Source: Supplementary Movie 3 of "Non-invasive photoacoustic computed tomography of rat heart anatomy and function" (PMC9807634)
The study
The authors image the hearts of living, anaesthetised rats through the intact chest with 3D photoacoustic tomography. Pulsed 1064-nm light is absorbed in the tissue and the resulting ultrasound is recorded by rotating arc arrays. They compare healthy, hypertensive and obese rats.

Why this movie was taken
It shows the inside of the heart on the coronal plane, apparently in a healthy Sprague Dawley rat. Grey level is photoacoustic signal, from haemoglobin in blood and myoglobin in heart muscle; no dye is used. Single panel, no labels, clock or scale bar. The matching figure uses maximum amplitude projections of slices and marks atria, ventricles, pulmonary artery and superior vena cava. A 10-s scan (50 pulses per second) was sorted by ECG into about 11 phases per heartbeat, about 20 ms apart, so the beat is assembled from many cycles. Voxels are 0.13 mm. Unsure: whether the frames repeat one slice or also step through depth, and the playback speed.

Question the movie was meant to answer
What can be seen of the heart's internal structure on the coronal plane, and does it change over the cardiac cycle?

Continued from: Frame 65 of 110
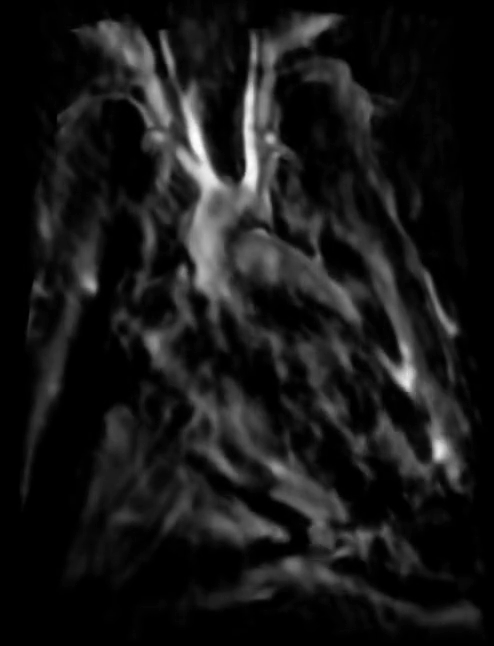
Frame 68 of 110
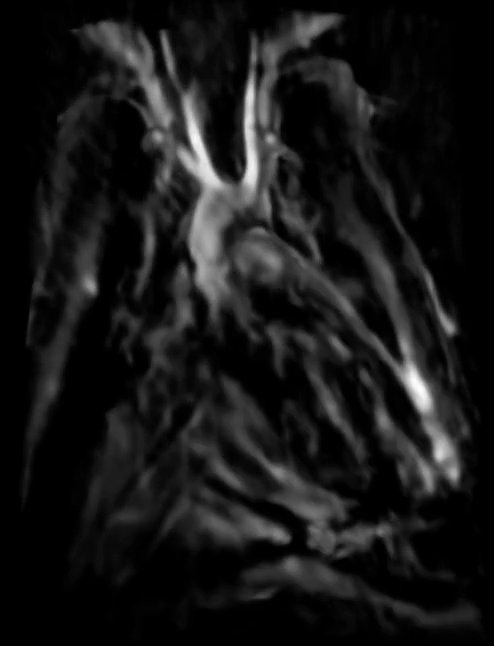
The ventricles are probably completing their filling, with the walls thinning from the inside as the chambers enlarge. The broad taper below the pulmonary artery loses its inner side while its outer edge stays nearly in place, leaving a narrow band beside a wider dark space. In other hearts, the inner wall surface moves more than the outer one during filling, so this fits a stretched free wall conserving its volume, though a wall swinging edge-on would look similar.

The wall's contact with the chest wall extends apexward rather than only brightening in place. The outer muscle fragment also lengthens toward the apex and splits into strands, while smooth bands replace the ragged inner muscle. Atrial contraction could give this last stretch, but it is not visible.

The upper great trunk looks narrower beneath fixed neck branches, but the whole image dims slightly around frame 67, so this need not be a real change in calibre. Motion slows to roughly half after frame 67, as at frames 24 and 46, the same phase in earlier 22-frame cycles. The heart is probably nearing its fullest state rather than pausing completely.

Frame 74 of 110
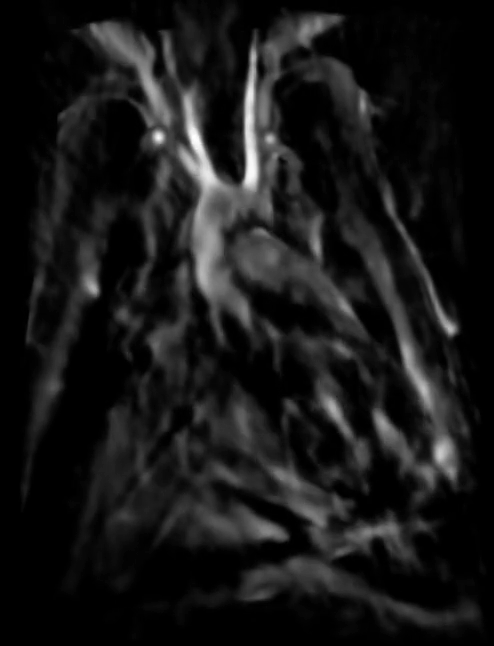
The ventricles are probably contracting, with their inner muscle shortening toward a fairly steady apex. The bands I take as papillary muscle become short, bright clumps. In the outer one, the basal end moves apexward while the apical end nearly holds its place. In other hearts, papillary muscles shorten this way as the base descends, keeping tension on the valve leaflets. Neither leaflets nor chordae are visible here, and twist through the plane could contribute.

The outer taper then broadens into a wedge and its contact with the chest wall disappears. The chest-wall band continues unbroken past the old junction, so the ventricle probably left a stationary neighbour, and the earlier brightness partly came from their overlap. The great trunk's forked root again extends apexward beneath fixed neck branches.

All this repeats frame 52, 22 frames earlier. The central clump is already brightest at frame 71, with the border still attached, and the junction has lost about two-fifths of its brightness by frame 73. These look like separate phases about 20 ms apart, so blended frames cannot have created the order.

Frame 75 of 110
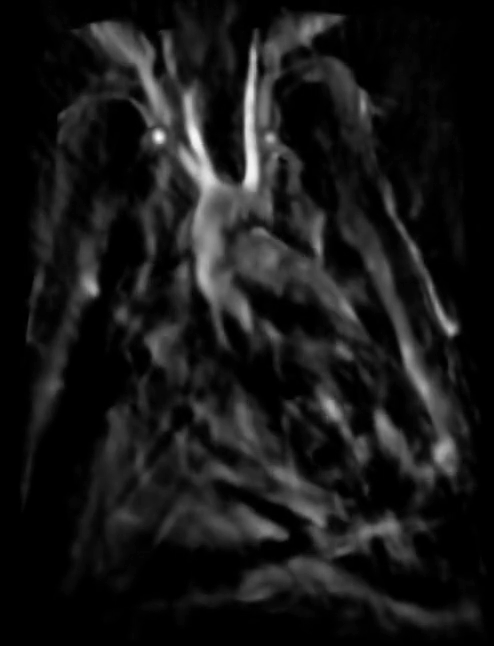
The ventricles are probably still contracting, in mid-ejection. The central band, plausibly papillary muscle, loses the continuity of its apical half and keeps one compact bright core, and the strip of muscle above it breaks into a separate small clump. The outer band dims slightly but keeps its length and place, and the great trunk's forked root holds or edges toward the apex rather than recoiling. If cross-bridges were letting go, the bands should lengthen and the root should move back, so fibres twisting through the plane explain the break-up better than relaxation.

The outflow profile becomes more mottled and its taper fades, as it did on the way to frame 55, one 22-frame beat earlier, when the root was still descending. The small round neck vessel is about as bright as it becomes in the cycle, which would suit the peak of an arterial pulse. The chest-wall knob also dims, perhaps because the apex no longer presses on or overlaps it.

Frame 74 looks like an average of frames 73 and 75, so this 10-ms change is half a step between two phases and cannot time any event by itself.

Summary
The heart pumps by cycling its muscle between contraction, which shortens, thickens and twists the walls, and relaxation, which lets them untwist and refill. The pattern recurs every 22 frames to the end of the movie. Odd frames hold the eleven phases and even frames look like averages of their neighbours, so at 220 ms per beat each frame is about 10 ms. Frames 1 to 3 are identical.

Counting from frame 3, the filled state has a long, thin outer wall against the chest wall. By about 50 ms (frames 8, 30, 52, 74) the inner bands have bunched into clumps, the wall is leaving the chest wall and the great trunk's root starts apexward, probably contraction. Around 80 ms (11, 33, 55) the root is still descending and the walls still drawing inward while the clumps fray, probably later ejection with twist. At about 110 ms (14, 36, 58) the free wall is thick, the root near its furthest reach and motion slow, probably end-systole. By 160 ms (19, 41, 63) the root has recoiled, probably relaxation and first filling; at 180 ms (21, 43, 65) the border regains the chest wall, and by 210 ms (24, 46, 68) filling is nearly complete. Without an ECG trace these phases are inferred from motion. In the study's sagittal movie, if it shares the same phases, the heart is also smallest around frames 13 to 17.

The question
The movie answers partly. It clearly shows that the heart's interior changes over a repeating cycle: compare the attached wall and long strands of frame 1, the fork of frame 21, the clumps of frame 41, the thick, continuous bands of frame 58 and the detached wall of frame 75. The repeats differ little more than compression noise and include the surrounding tissue, so the plane does not step through depth and the same averaged beat is probably replayed; agreement between separate beats cannot be judged. The great trunk with neck branches, probably the aortic arch, and oblique muscle bands separated by dark spaces are visible. Pulmonary artery, septum, papillary muscle and free wall are plausible identifications; atria, superior vena cava and valves cannot be securely identified. Chamber volume cannot be measured, because dark spaces need not be bloodless and twist carries muscle through the plane.

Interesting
First, the great trunk's root moves apexward through contraction, by roughly a sixth of the trunk's width at frame 15, and recoils by frame 21, while the neck branches stay nearly fixed. In people, systolic descent of the base similarly stretches the ascending aorta, and its recoil is proposed to aid filling (PMC13315821). This could report long-axis ventricular function in hypertensive hearts. I am fairly sure of the motion, less of its cause. Tracking the root in 3D beside echocardiographic measurement of the valve ring would test it.

Second, the inner bands clump about one phase before the outer wall leaves the chest wall (frame 52, clearer by frame 74). Papillary muscle may tighten before ejection shrinks the chamber, or twist may merely turn it through the plane. My confidence is low. Volumetric strain tracking with simultaneous ECG and ventricular pressure would separate these.

Third, a small round neck vessel brightens by about half during contraction and peaks near 60 ms, which suggests an arterial pulse, but its fainter counterpart on the other side peaks later, so motion through the plane is possible. The liver margin brightens at end-systole (frame 58), perhaps because the shrinking heart tugs the diaphragm, or from venous pulsation. Doppler ultrasound of both, with separate respiratory gating, would test these.

